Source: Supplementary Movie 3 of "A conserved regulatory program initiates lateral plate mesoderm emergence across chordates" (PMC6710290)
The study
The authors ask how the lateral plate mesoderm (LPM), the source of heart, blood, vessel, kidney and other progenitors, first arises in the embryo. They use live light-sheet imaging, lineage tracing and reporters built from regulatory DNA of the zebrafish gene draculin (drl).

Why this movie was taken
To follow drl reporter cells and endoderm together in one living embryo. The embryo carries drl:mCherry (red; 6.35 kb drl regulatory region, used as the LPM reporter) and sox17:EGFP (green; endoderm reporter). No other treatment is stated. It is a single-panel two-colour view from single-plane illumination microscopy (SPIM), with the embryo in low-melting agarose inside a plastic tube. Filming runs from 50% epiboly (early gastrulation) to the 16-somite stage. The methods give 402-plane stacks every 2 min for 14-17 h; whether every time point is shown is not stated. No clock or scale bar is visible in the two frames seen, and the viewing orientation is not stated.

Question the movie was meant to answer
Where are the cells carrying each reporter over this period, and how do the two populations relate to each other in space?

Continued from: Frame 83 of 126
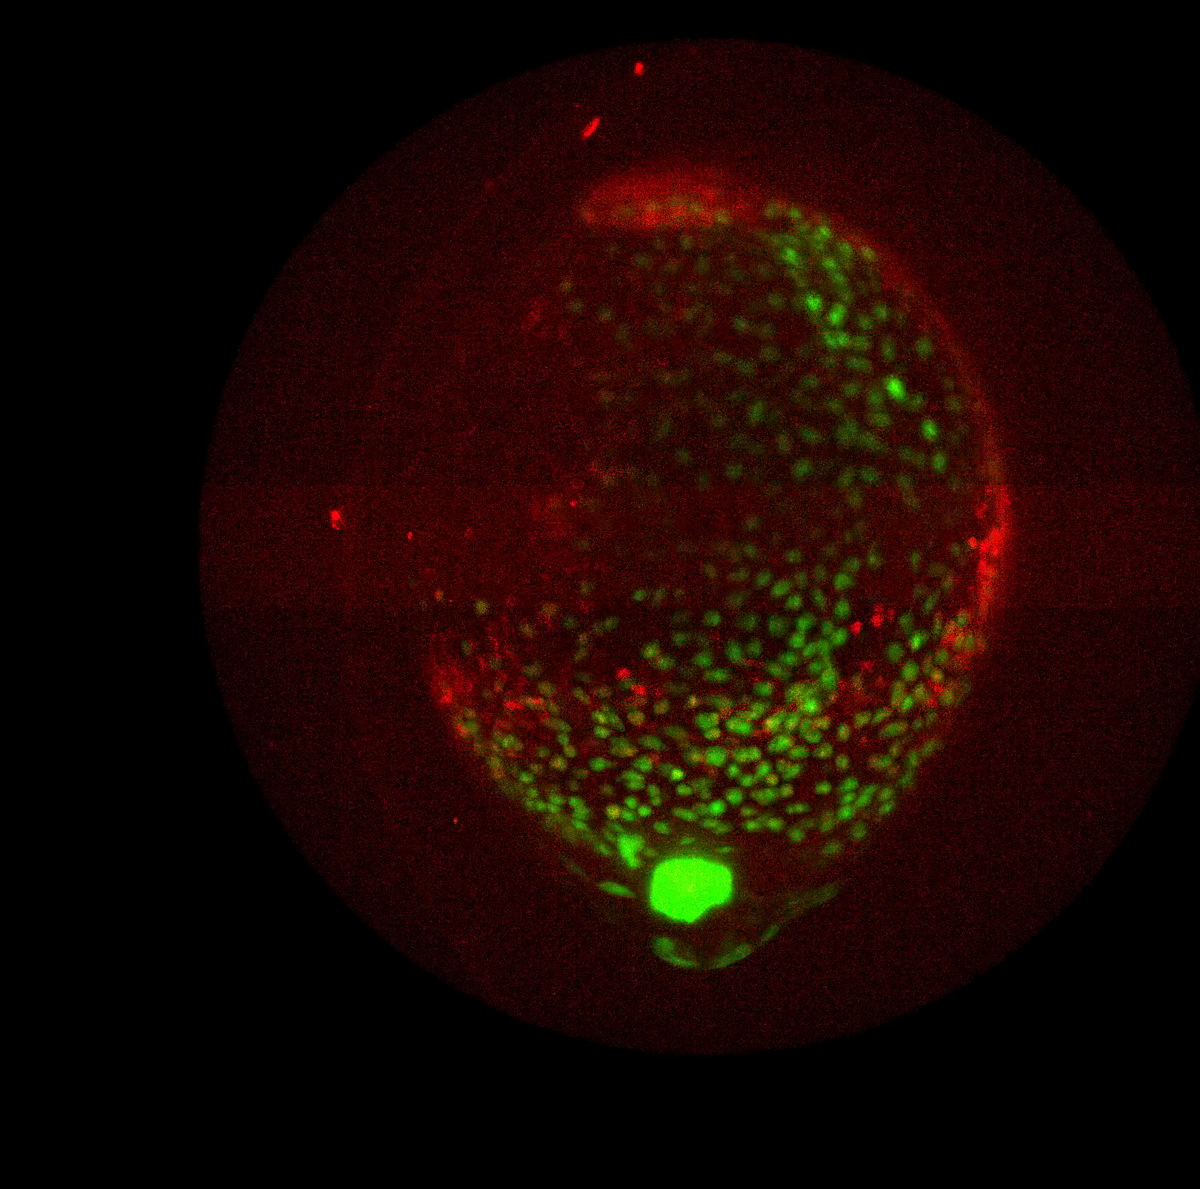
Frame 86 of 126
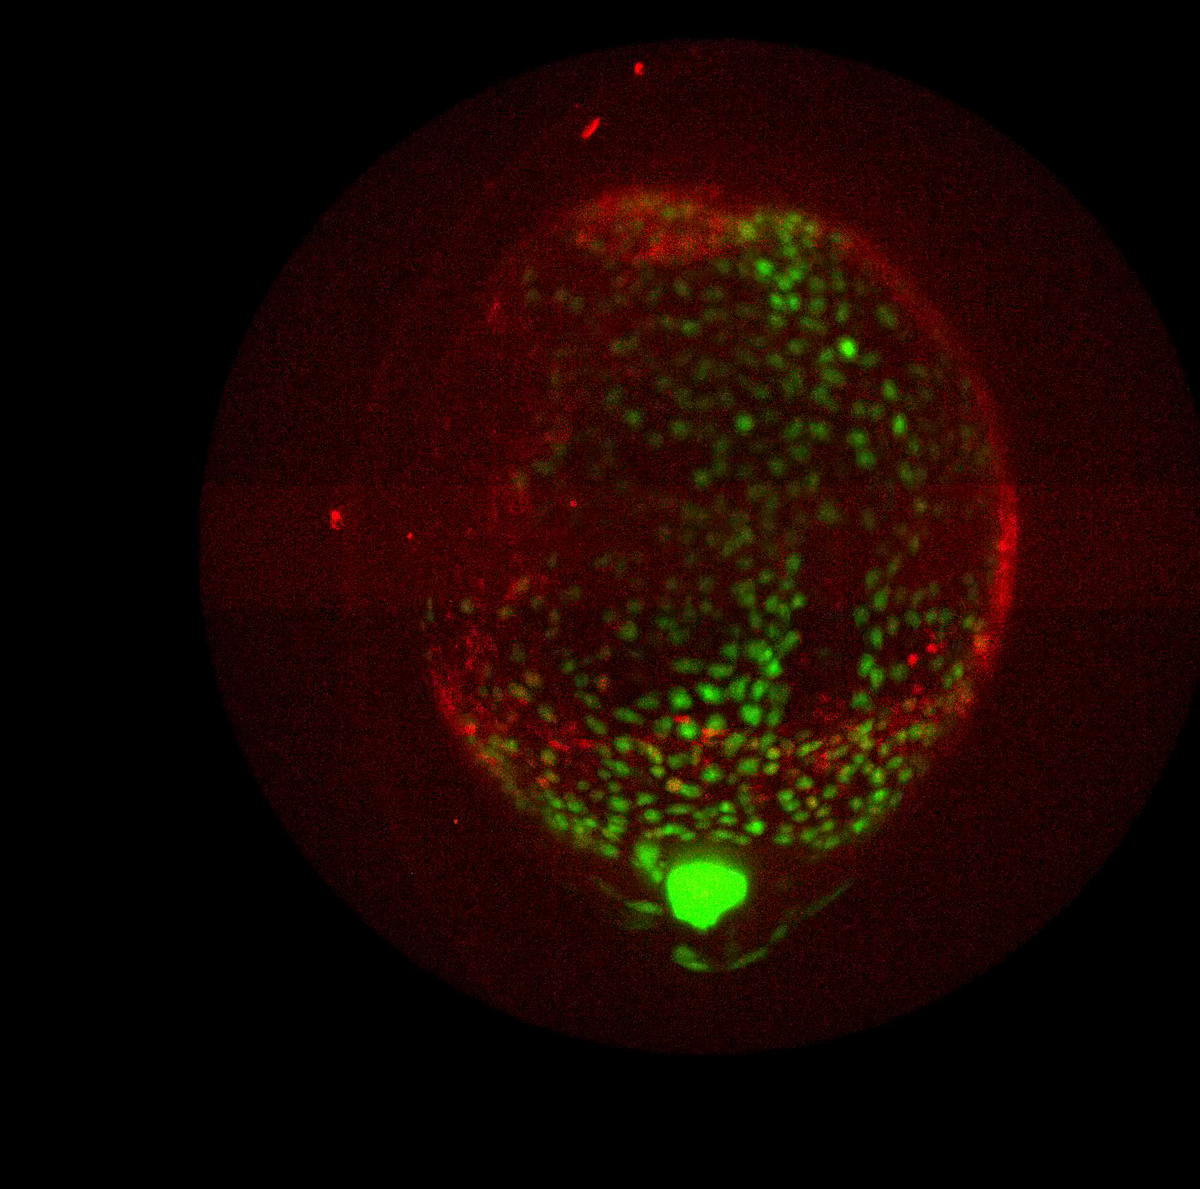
The embryo keeps rolling, bringing the presumed dorsal midline onto the visible face. The dense central sox17 row moves away from the former dorsal border and a sox17-poor lane widens beside it, with a second sox17 row on its far side. Both tracked drl pairs move the opposite way and toward the tail, so they probably lie on the far side. The first pair crosses the lane and the second row. The more lateral pair joins a stripe of drl cells that now arcs more continuously across the face, probably the tail-end part of the LPM seen through the embryo.

Anterior sox17 cells move much farther than the forerunner mass, which turns only about 3°, and the drl-rich tip comes onto the face with sox17 nuclei overlying it. Near and far sides moving oppositely explain all of this more simply than drl cells shearing past endoderm, although some convergence may continue underneath.

The first pair is now two clear bodies without an obvious third, which favours division. The stray clump stretches toward the forerunner mass, narrowing the gap slightly; contact is not clear.

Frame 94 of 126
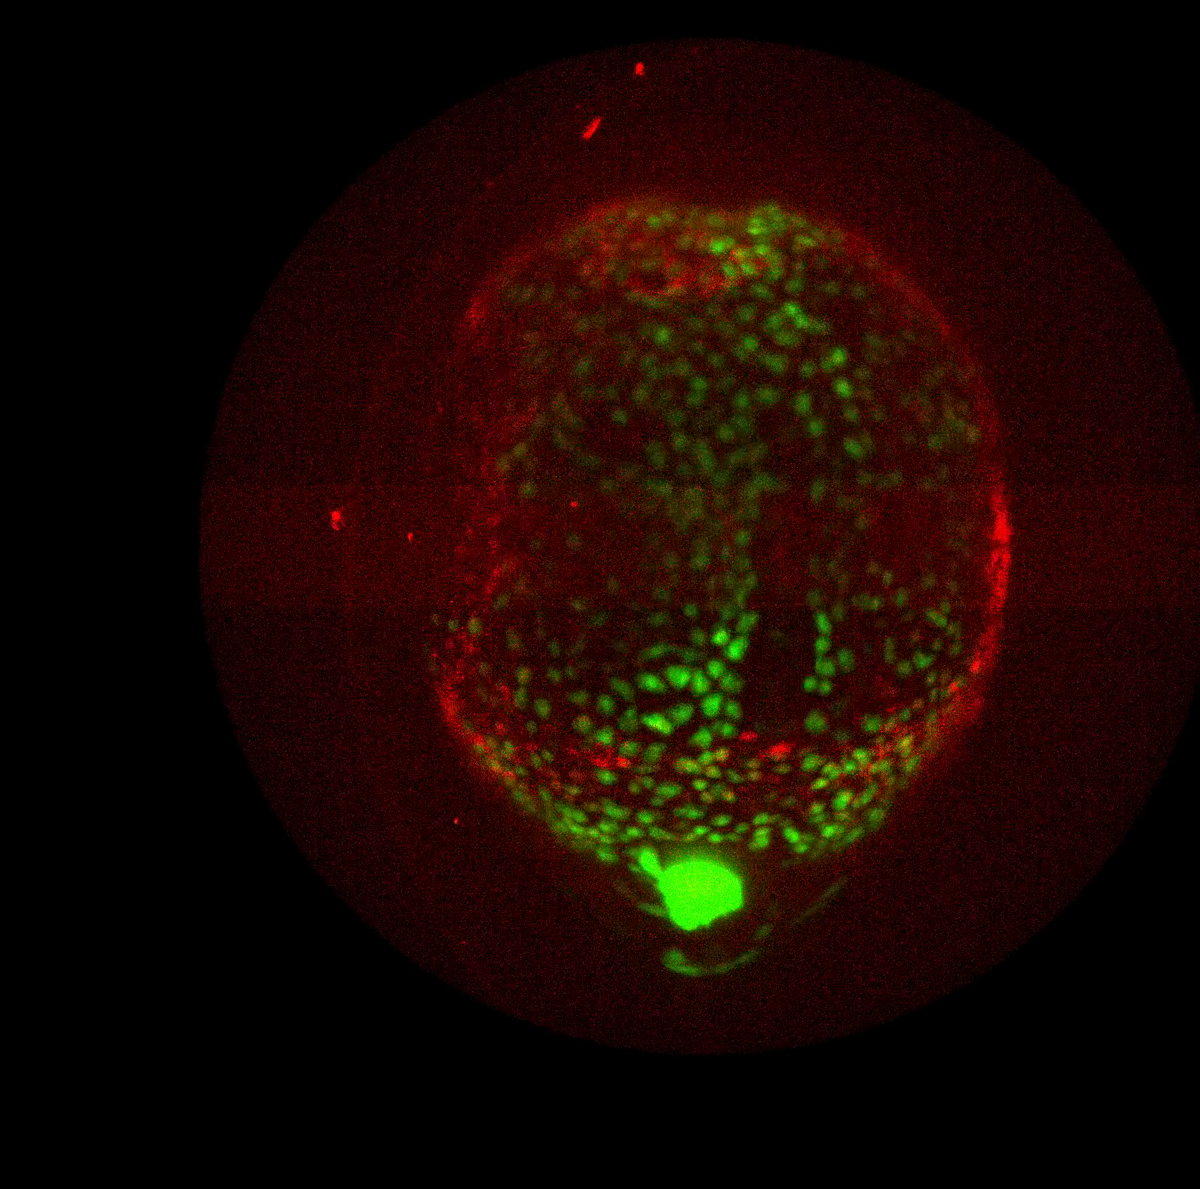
The endoderm is settling into two straight-edged rows on either side of a sox17-poor lane that points toward the forerunner mass. The lane stays about as wide while both rows drift together across the face. In other zebrafish work, endoderm forms two stripes beside the dorsal midline, probably stacked against the notochord (PMC5450312), so this is probably the dorsal midline. Its rows came from the crowded sox17 border, which was therefore dorsal as I labelled it, seen nearly edge-on before the roll.

Drl cells and many mixed-signal cells nearer the tail travel steadily the opposite way. The first tracked drl pair, already past the second sox17 row, moves outward to the edge-on drl band. The other pair reaches the tailward end of the row bordering the lane. Because mixed-signal and sox17 cells here move with the drl cells, opposite faces of a rolling embryo seen in projection explain this well. Neither pair's path therefore shows LPM entering the midline.

The stray clump now appears joined to the forerunner mass as a knob, so rejoining has probably resumed, although glare could hide a gap.

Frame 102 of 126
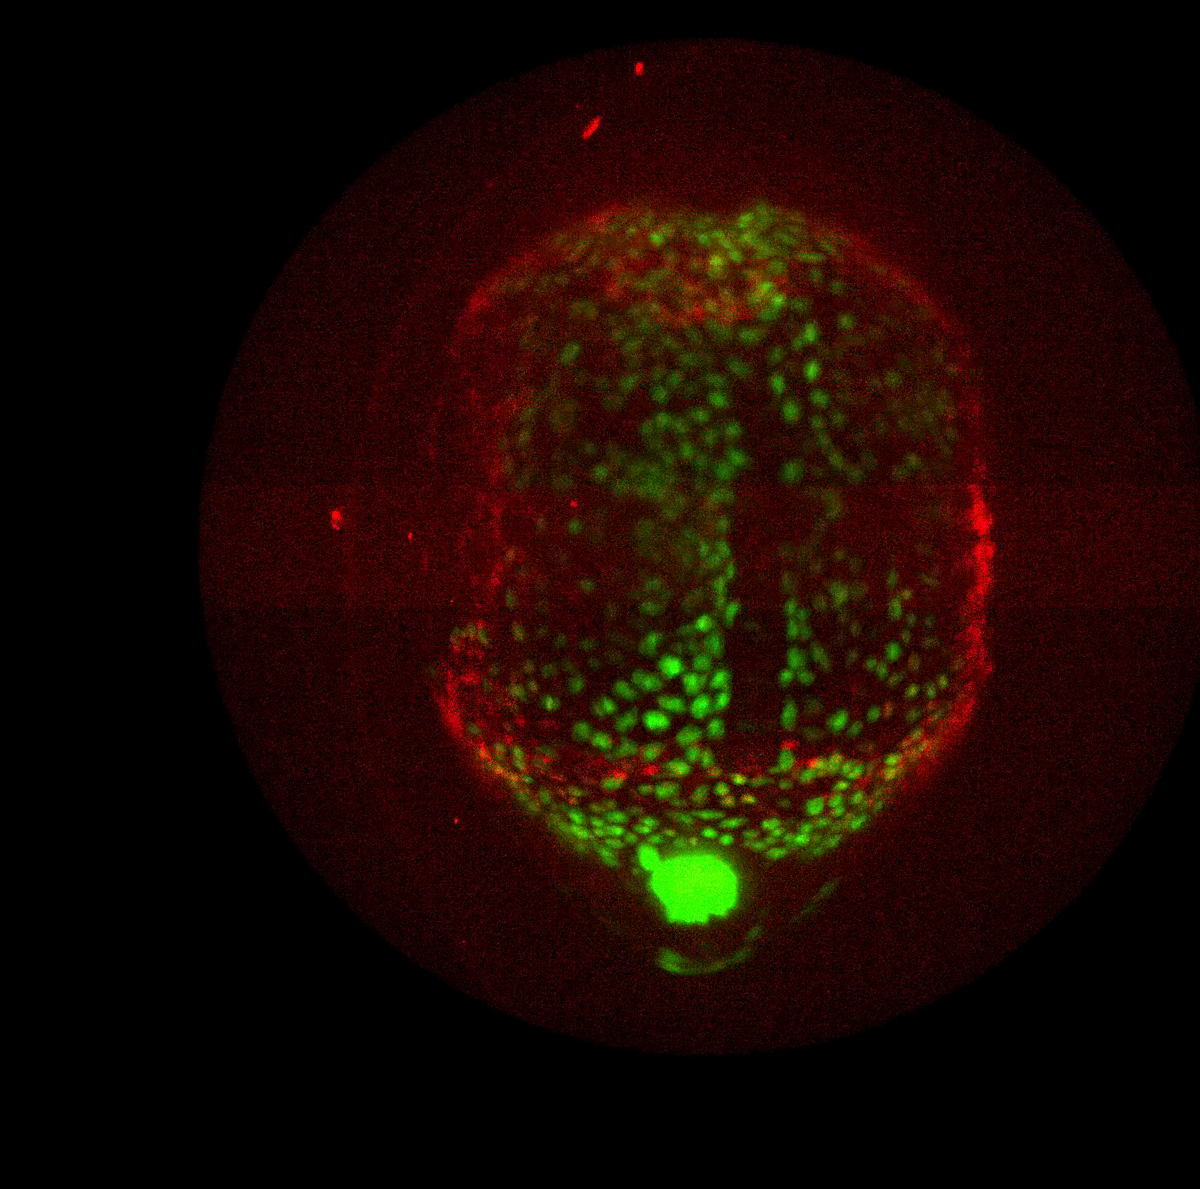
Axis formation is ordering the endoderm into two sheets flanking a long midline, with drl-rich LPM candidates outermost on both sides. The sox17-poor lane now runs almost from the head to the tail. Its borders have straightened into near-parallel rows, and the row nearer the bright edge-on drl band fills in tailward. This supports my notochord reading, although the notochord itself is unlabelled.

That row moves farther than the opposite row, narrowing the lane by roughly a tenth to a fifth. The band also moves inward by a similar amount, as expected if LPM and endoderm converge. The opposite drl edge hardly moves while the midline drifts toward it, so a roll of a non-round embryo probably contributes. Tailward drl cells, including streaks likely to be one tracked pair, keep moving the opposite way, as does the anterior drl-rich patch, consistent with far-side cells in projection.

The stray clump remains a knob on the forerunner mass without visibly merging further, and no Kupffer's vesicle lumen is visible, although saturation could hide one.

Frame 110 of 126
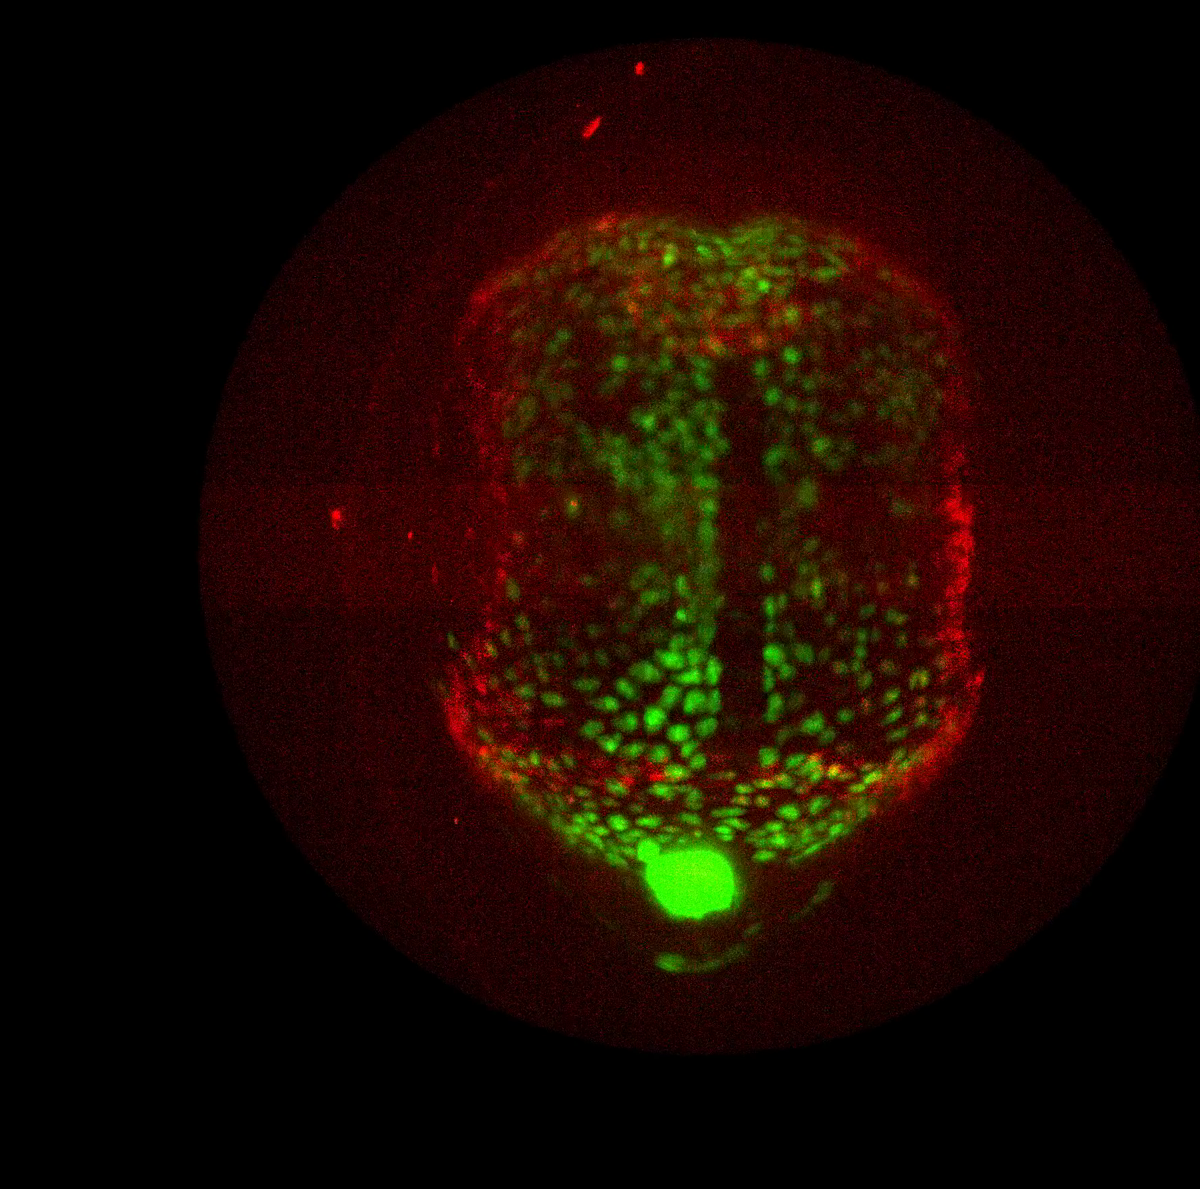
Endoderm and the presumptive LPM are converging on the midline, shown most clearly where the sox17-poor lane gradually narrows by roughly a sixth in its tailward half. The edge-on drl band moves inward farthest, the sox17 row on its side slightly less and the opposite row least. A rigid roll predicts the reverse, with cells facing us moving most and those at the edge least, so I gave roll too much weight for this band, although a common drift remains. The opposite drl edge creeps slightly inward, against that drift, and the midline comes closer to it as well. The drl edges therefore approach the midline from both sides, though drift and roll prevent comparing their true speeds.

The band draws in along the trunk but not nearer the tail, leaving a step like the one on the other side. Along the trunk, the row farther from this band sharpens into a nearly single-file sox17 border, as expected beside a narrowing notochord.

The anterior drl patch moves tailward and tailward drl cells still drift opposite to the rows, consistent with far-side cells. The forerunner mass smooths, its knob persists and no lumen is resolved.

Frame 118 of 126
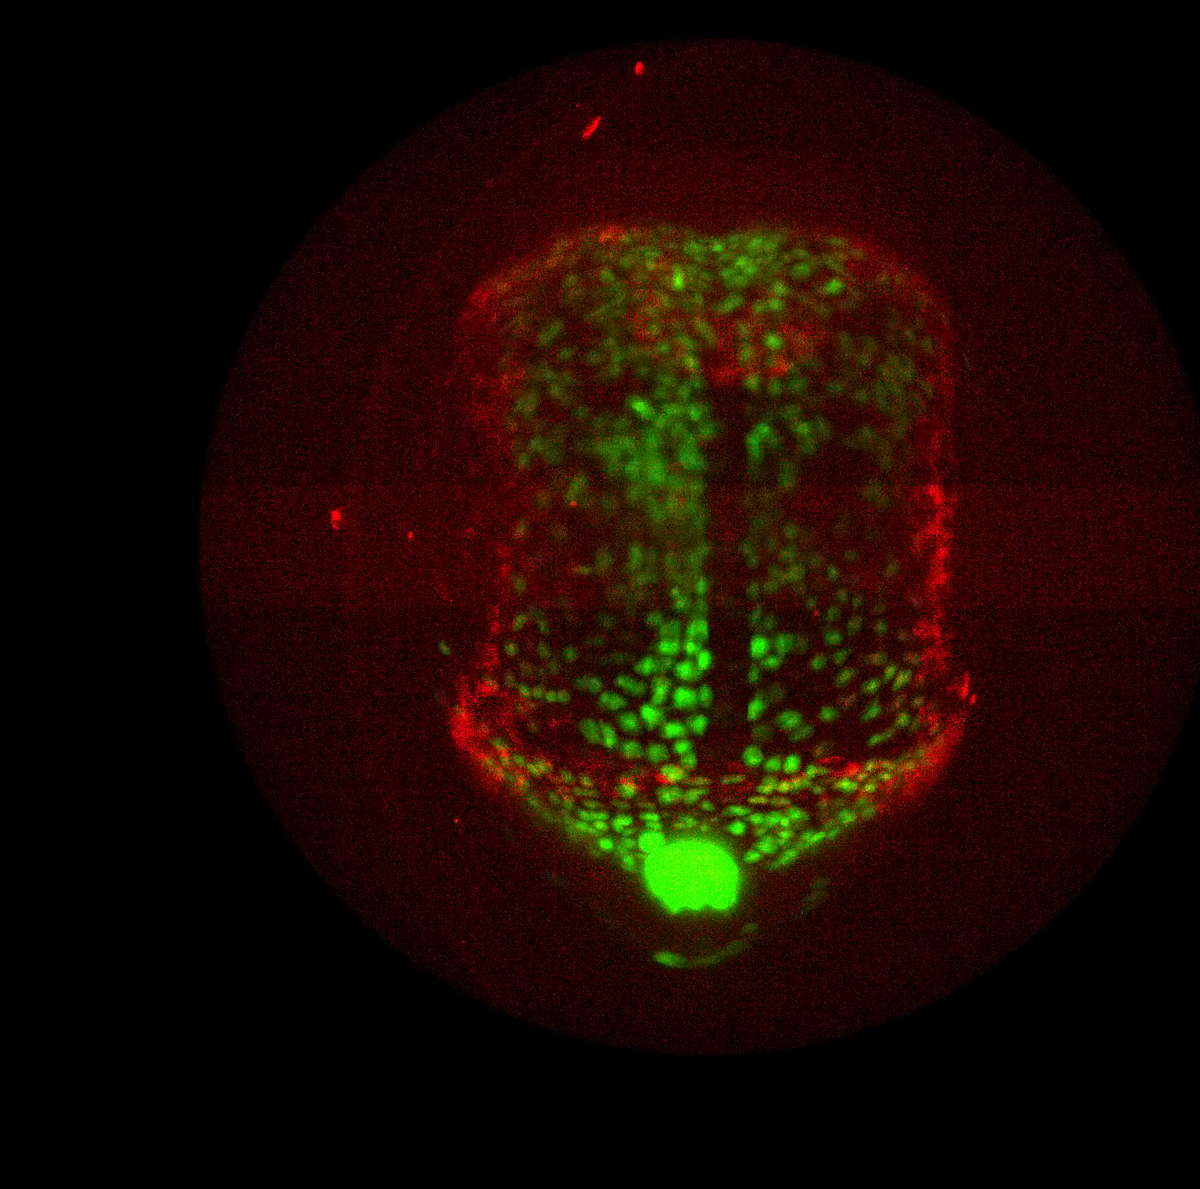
Convergence continues, and the embryo narrows from both sides. The sox17-poor lane narrows by roughly a tenth as the endoderm row next to the bright drl band shifts farther than the opposite row, while the band again moves in farthest. The opposite drl edge keeps creeping inward against the shared drift, and the midline-to-edge distance shrinks on both sides, as expected for presumptive LPM convergence. The farther row's single-file trunk border thickens as sox17 cells pack beside it, probably through medial accumulation.

The head end and forerunner mass move slightly toward each other, so axis lengthening is not visible here; extension around the yolk or tilt could hide it. Tailward drl patches still drift opposite to the rows, supporting far-side projection.

One apparent double-signal spot comes apart as its sox17 cell moves off a fixed speck that has sat there since the first frame. The speck is debris rather than a drl cell, so this says nothing against true double-positive cells. The forerunner knob remains, with no resolved lumen.

